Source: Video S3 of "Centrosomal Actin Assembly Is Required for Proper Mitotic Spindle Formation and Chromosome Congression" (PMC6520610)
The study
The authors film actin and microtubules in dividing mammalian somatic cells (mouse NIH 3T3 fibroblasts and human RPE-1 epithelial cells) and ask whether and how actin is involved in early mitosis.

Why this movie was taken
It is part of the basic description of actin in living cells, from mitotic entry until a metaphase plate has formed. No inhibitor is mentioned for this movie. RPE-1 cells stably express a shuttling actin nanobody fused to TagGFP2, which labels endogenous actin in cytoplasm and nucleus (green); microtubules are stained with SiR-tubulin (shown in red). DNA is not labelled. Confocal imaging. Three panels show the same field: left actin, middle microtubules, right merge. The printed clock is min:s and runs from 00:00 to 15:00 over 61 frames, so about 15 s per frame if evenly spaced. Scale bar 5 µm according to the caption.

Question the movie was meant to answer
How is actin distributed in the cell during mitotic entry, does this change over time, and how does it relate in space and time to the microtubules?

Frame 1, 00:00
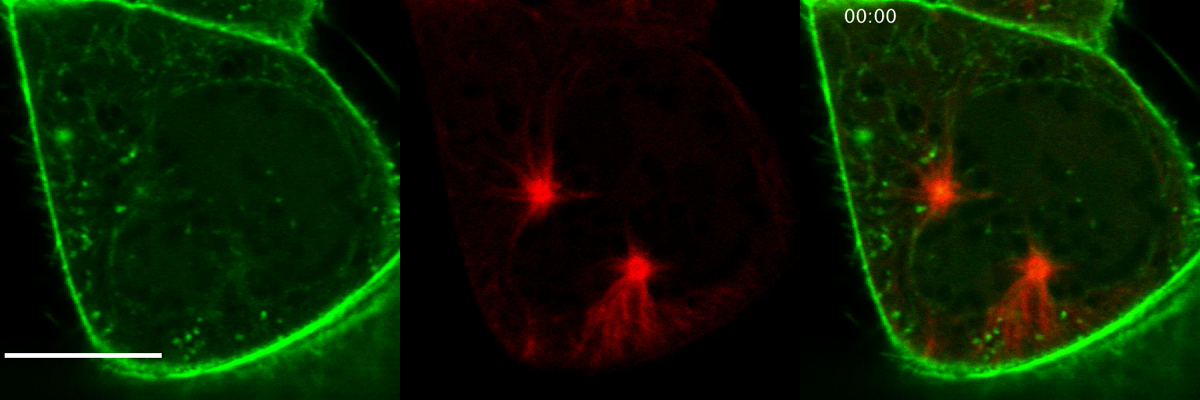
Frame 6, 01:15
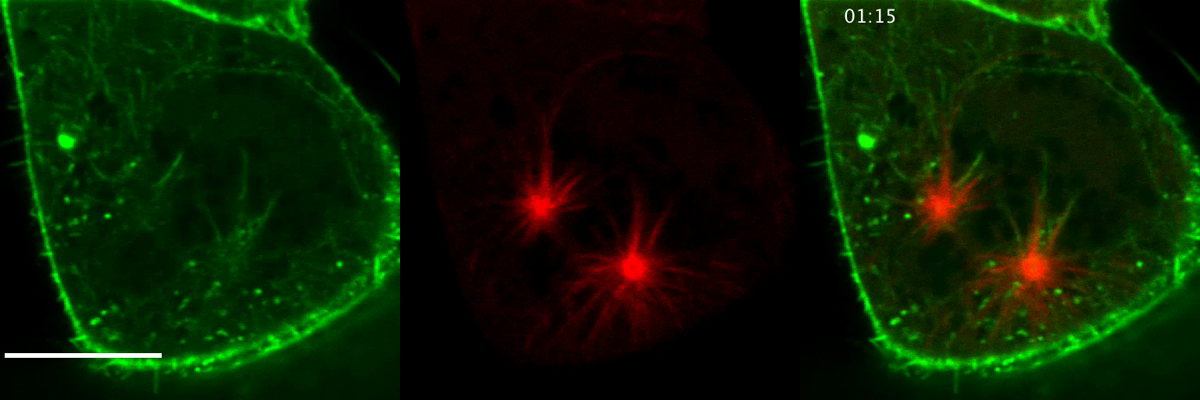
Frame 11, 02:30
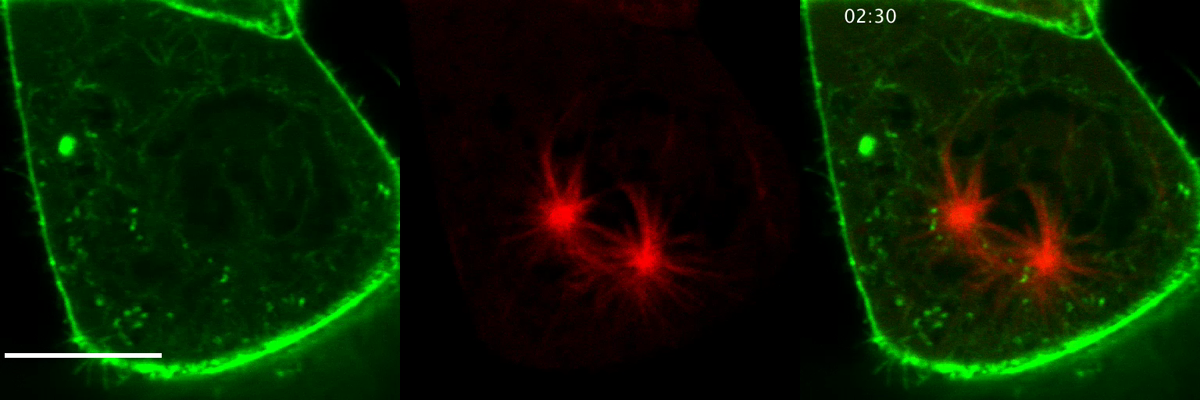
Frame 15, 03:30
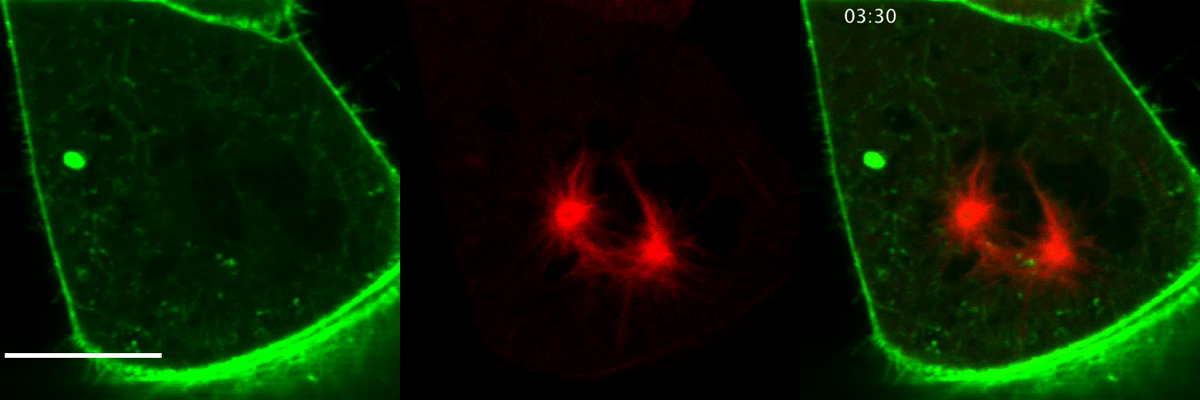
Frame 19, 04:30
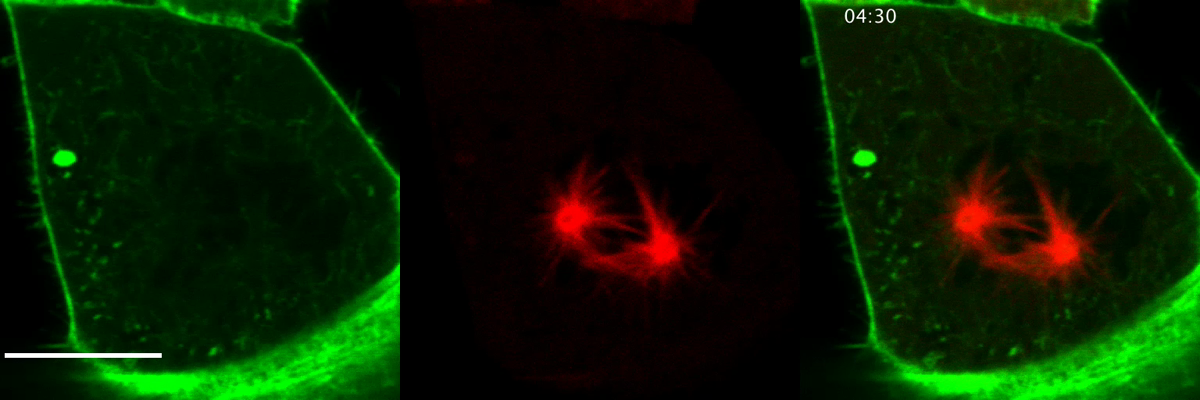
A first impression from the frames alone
Actin spikes may lead the microtubules: at 00:45 actin occupies a path that microtubules visibly fill only later. Seen: at 00:45 the lower aster carries one long, thin actin spike reaching clearly beyond its short inward microtubule ray. At 01:15 and 01:30 microtubules extend further along similar paths, with actin still beyond some tips. By 02:00 long microtubule bundles fill this region and actin flanks them. Inference: actin may mark or prepare the route for the first microtubules entering the nuclear space, rather than being laid down on finished bundles. The notes describe spikes outrunning microtubules at single times, not this order. Alternatives are single microtubules too faint for SiR-tubulin at this display, or drift of rays through the plane.

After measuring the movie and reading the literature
Actin spikes sometimes run ahead of spindle microtubules
In this one filmed cell, two or three thin actin spikes reached into the former nucleus before visible microtubules and microtubules later filled part of their paths, which the authors already published, but most microtubule stretches there had no actin on their path in the 30 seconds before.

When the nuclear envelope opens in early mitosis, microtubules from the two centrosomes grow into the space that held the nucleus. The first reader saw an actin spike enter first and suggested that it marks the route. Whether actin guides microtubules cannot be tested in this movie: there is one cell, one plane and no perturbation. Only order can be measured.

On the named spike (1 of 1) the order holds. At 00:45 actin extends about 31 px (2.3 µm on the Fig. 2A scale) beyond the microtubule tip. On the fixed path microtubules reach y=190 about 30 s after actin, and 74% of the actin-only segment is covered within 45 s; deeper parts of the spike are covered at most 18-26%. A ray of the other aster shows actin first in its outer part, but microtubules first in its inner part. The channels register within 0-2 px. A plainly visible thin microtubule is about three or more times brighter than the signal on the outer spike, but a dimmer one cannot be excluded.

Counting all segments in the nuclear region narrows the claim. Microtubules later cover 4 of 10 actin-only segments, 3 of them with no microtubule before. In reverse, 4 of 17 microtubule-only segments gain actin. Most telling against a guide, 12 of 17 microtubule-only segments had no actin on that path in the previous 30 s. Per pixel there is a modest bias towards actin first, 19% against 5% by chance, versus 11% against 7%. One microtubule ray at frame 9 outruns its actin.

Other movies do not show a general lead. S5 has no net lag between the asters, while delayed-copy controls are detected; the test could miss a few leading tracks such as those in the authors' kymograph. In S2 the main inward rays look microtubule-tipped by eye. S4 is undecided.

So 'some spikes lead' is well supported in this cell, and 'actin prepares the route' remains inference. Shared growth from one centre through the same gaps between chromosomes explains the data at least as well.

The finding is not new. The source paper's heading and text state that spindle actin precedes kinetochore microtubules and propose guidance; Fig. 2A appears to show this very cell and Fig. 2E the kymographs. Figs 1 and 3 and the Methods give no order on rays. A 2024 study in RPE cells reports the same and counts guidance events. What is left is only a critical count of opposite-order events in one cell. The movie's scale bar is probably 10 µm, not the stated 5 (inferred).

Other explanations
1) Common origin, no guidance: both polymers grow from the centrosome through the same gaps between chromosomes. For: mixed order, unpaired filaments, most MT-only segments without earlier actin (12 of 17), no net lag in S5. Against: actin-only pixels gain MT above chance, but shared geometry predicts that too. About 55%; cannot be separated here.
2) Dim MT already inside the spike. For: outer MT contrast in frame 4 is 2-8, and 8 at y=180 is just above the 95% background of 6.3; dim dye, 8-bit display. Against: the thinnest plainly visible MT gives 22-24, but may not be single. About 15% for the outer half of the named spike.
3) Rays moving through the plane. For: single plane, moving centrosome, spike broken in frame 5; this could also explain MT segments without earlier actin. Against: one channel would have to leave while the other stays, over several frames. About 15% as the whole account of the lead.
4) Channel offset or scan delay. Against: offset 0-2 px; the spike tip moved 21-24 px per 15 s (63, 87, 108), so even a full frame of delay falls short of a 31-42 px lead. Below 3%.
5) Bleed-through. Against: each channel shows filaments absent from the other in the same frame. Below 2%.

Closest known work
PMC6520610 (source; text opened): same claim, same guidance idea, apparently the same cell in Fig. 2A; kymograph from the NIH 3T3 movie; no count of order.
PMC11260166 (nearest independent paper; passages opened; FAM110A, PNAS 2024): RPE cells with actin chromobody and SiR-tubulin; 'F-actin formed rapidly after NEB and frequently preceded growth of the spindle microtubules'; guidance events manually scored per cell, fewer after FAM110A depletion or CK1 inhibition. In the passages read, no MT-first count.
PMC6545563 (passages opened; EMBO J 2019): HeLa, actin rises at centrosomes at mitotic exit with lower MT density; little centrosomal actin in STLC-arrested prometaphase. Different stage, opposite sign.
PMC7262599 (abstract only): perinuclear prophase actin. PMC6080919 (abstract only): starfish oocyte F-actin and MT capture.
Left as new: nothing in the lead itself; only the opposite-order counts in one cell.

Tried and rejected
Automatic polar tracing: it gave MT ahead of actin in frame 5 (74 v 61 px), and actin ahead in the other frames; values for frames 5-9 rejected because the path leaves the ray and the spike is broken; replaced by fixed paths and segmentation.
Lagged correlation in S5: no lead; controls detected. Shared drift, or a lead limited to a few tracks, could hide it, so Fig. 2E is not refuted. My cross-section kymographs of S5 are mixed and not the authors' exact line.
S4 line measurement: inconclusive; actin above the cut on most of the line from frame 1, so it does not confirm the MT-first impression from a check.
My earlier statement that an actin rod follows on the same track at frames 9-10 was weakened after a check.
First registration attempt failed on a software argument, redone.
Inhibitor movies S6-S8 not opened: they test dependence, not order on a ray.

